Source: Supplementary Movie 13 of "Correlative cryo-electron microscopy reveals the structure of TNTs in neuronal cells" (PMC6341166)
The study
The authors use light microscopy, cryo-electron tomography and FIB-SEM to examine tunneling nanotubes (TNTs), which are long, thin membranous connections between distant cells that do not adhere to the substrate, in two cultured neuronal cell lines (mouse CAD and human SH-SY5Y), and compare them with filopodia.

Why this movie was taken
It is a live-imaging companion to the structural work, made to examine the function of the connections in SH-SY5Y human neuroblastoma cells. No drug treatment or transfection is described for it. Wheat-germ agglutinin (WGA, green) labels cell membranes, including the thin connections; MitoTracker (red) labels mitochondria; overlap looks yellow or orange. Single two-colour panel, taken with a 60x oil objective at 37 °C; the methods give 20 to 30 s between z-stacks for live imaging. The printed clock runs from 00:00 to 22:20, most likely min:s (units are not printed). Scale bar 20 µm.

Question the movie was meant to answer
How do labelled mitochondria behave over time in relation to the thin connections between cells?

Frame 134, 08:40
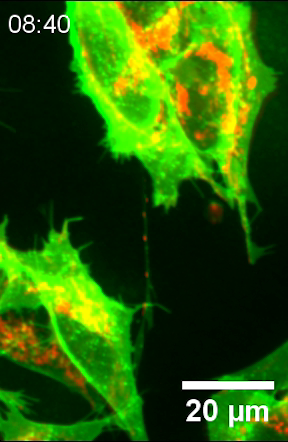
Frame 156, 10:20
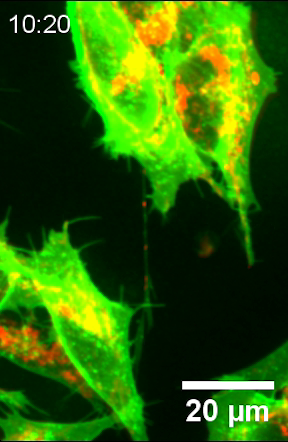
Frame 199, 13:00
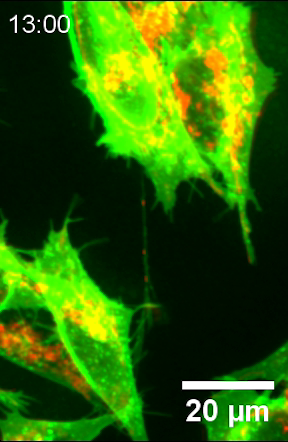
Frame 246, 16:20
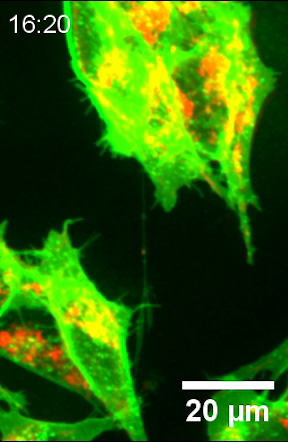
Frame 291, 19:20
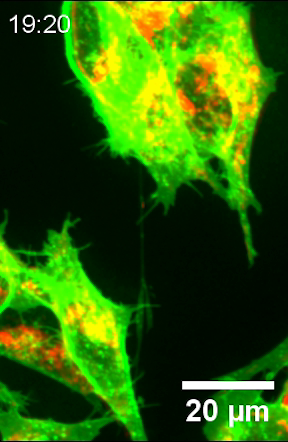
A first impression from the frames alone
A free body carrying MitoTracker and WGA signal drifts about 40 µm from near the upper cells to the lower cell's flank, opposite to the convoy. Seen: a blurred round body about 2-4 µm across, with MitoTracker and WGA signal partly separated, is absent at 07:40 and appears at about 08:20 between the upper foot and the free-ended process. It moves down and across the gap, stays near the filopodial crossing from about 13:00 to 15:20, and is beside the lower part of the lower cell at about 16:20-17:20. The notes describe only its late wandering near the crossing. Its path follows neither the strand nor any visible process. Inference: it could be a shed cell fragment or large vesicle that holds mitochondrial material. That would be a route between cells not needing a nanotube, and a confounder when scoring cargo near the strand. Its origin is not seen; it may have come into focus from the medium as debris. Its pause at the crossing may be brief adhesion or chance.

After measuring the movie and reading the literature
A labelled particle drifts freely between the cells
In one movie, one round particle about 2 to 4 micrometres wide, bright in both the mitochondrial and the membrane colour, comes into view near the upper cells and travels about 47 micrometres to the lower cell without following the nanotube; where it came from and what it contains cannot be told.

What cannot be tested comes first. The published file is a flat projection with two dyes, so the particle's depth, source, content and fate are all unknown, and everything here rests on one body in one field.

That body is real. It is absent at 07:40, faint near the upper cells at 08:00 and clear from 08:20. I located it in 28 of 28 time points to 17:20. It moved 46.7 µm net, mostly down the image, while the lower cell stayed within half a pixel. A scan of the cell-free background found no second such body, although it did find the puncta on the strand. Movie 14, the only other live movie, shows none (0 of 1).

Its motion mostly looks passive. Steps are uncorrelated, and its spread lies within that of a simulated particle with drift and diffusion. Two results count against simple free drift. Sideways diffusion, 0.064 µm²/s (0.040-0.120), is below the 0.16-0.33 expected for a free 2-4 µm sphere. The downward drift also stalls near the filopodial crossing (p = 0.04), though the clustering test there is weaker (p = 0.06-0.12). Brief contact with filopodia or a change in height would each explain this; neither is seen.

The first reader saw the two colours partly separated. The offset grows smoothly down the field. Attached structures at the upper foot, and at the lower cell's flank after the body had gone, show similar offsets, and red puncta on the lower strand lie beside the green before the body arrived. But lower-strand correlations did not match, and the flank before the body gave no clear value. Channel misalignment is therefore probable, not proven. A body with mitochondria at one side stays possible.

Origin is open. No bud or neck appears in the four time points I inspected before it arrived, but one hidden above the cell would be missed. Fading beside the lower cell could be loss of focus or uptake. Red signal is not proof of mitochondria: published work shows that the dye moves without them.

Fig. 6h of the paper almost certainly shows the same body, unmarked, beside the strand; I found no comment on it in the text or supplements I read. The nearest published case is 2-6 µm mitochondria-bearing vesicles from melanoma cells, where release and content were shown. Here neither is. I call this a real but ordinary free particle, probably debris or a large vesicle: a small caution when scoring red spots near a nanotube, not evidence of another transfer route.

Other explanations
1. Shed by the upper cells just before 08:00 (0.15; compatible with passive transport afterwards). For: first seen within a few µm of them; both labels present. Against: 0 of 4 time points before its appearance (frames 101-116) show a bud or neck. A bud on the upper side of the cell would be hidden, so this is not decisive.

2. Brief adhesion or tethering at the crossing (0.4; not exclusive). For: drift stalls there (p = 0.04), x diffusion is low, and the body comes within 1-3 µm of the strand for many points. Against: clustering p = 0.06-0.12; it leaves again; no tether is resolved.

3. Self-moving vesicle, blebbisome-like (0.05). Against: motion statistics fit drift plus diffusion and the body is smaller than reported blebbisomes. Blebbing cannot be resolved.

4. A truly two-sided body, mitochondria at one pole (0.15). For: some registration controls did not match. Against: the upper foot and the late flank do match, and a free 2-3 µm sphere should lose its orientation within 20 s (calculated correlation 0.05 or less) while the offset turned only 13° per step. A tethered body would escape that argument.

5. Imaging artefact as a whole (<0.01). Against: 28 of 28 time points in both channels, stable cells, and a matching body in Fig. 6h.

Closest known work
Nearest: PMC10799373 (opened, passages). Melanoma cells release 2-6 µm extracellular lipidosomes holding mitochondria; MitoTracker Red CMXRos and WGA are among the stains, and other cells take them up. Same: size range, detached body, dye classes. Different: there the release was seen and mitochondria were confirmed with independent markers. What is left as new here is only one unexplained sighting beside an SH-SY5Y nanotube.

PMC11906356 (opened, passages): blebbisomes, average 10 µm, motile, with functional mitochondria; also lists exophers 3.5-4 µm and migrasomes 0.5-3 µm. Ours is smaller and shows no resolved blebbing.

PMC11762852 (opened, passages): prostate cancer cells pass organelles by nanotubes and vesicles, and vesicles move along the outside of nanotubes. Ours does not ride the strand.

PMC10917768 and PMC13030966 (opened, passages): MitoTracker transfers without mitochondria, in the second without cell contact; this already covers the caution about dye.

PMC6389894 (search result only, not opened): WGA labels migrasomes.

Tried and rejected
- Steady uniform flow as the whole account: weakened by the stall test (p = 0.04).
- 'Pause is only chance', my first position: withdrawn; tests give p = 0.04 to 0.12.
- 'Colour separation is certainly misalignment', my first position: lowered to probable, because some registration controls failed or disagreed. The first phase-correlation control also failed on some crops.
- Some lower-strand and flank windows of a check included the body itself while it was there; a check repeats them using only times before and after it.
- Directed self-motion: step autocorrelation and MSD stay within the random-walk range.
- Budding from the upper cells: looked for, not seen.
- Uptake at the flank: cannot be told from loss of focus.
- The red/green ratio falls from about 1.5 to about 0.5. Not interpreted, because display saturation and defocus change.

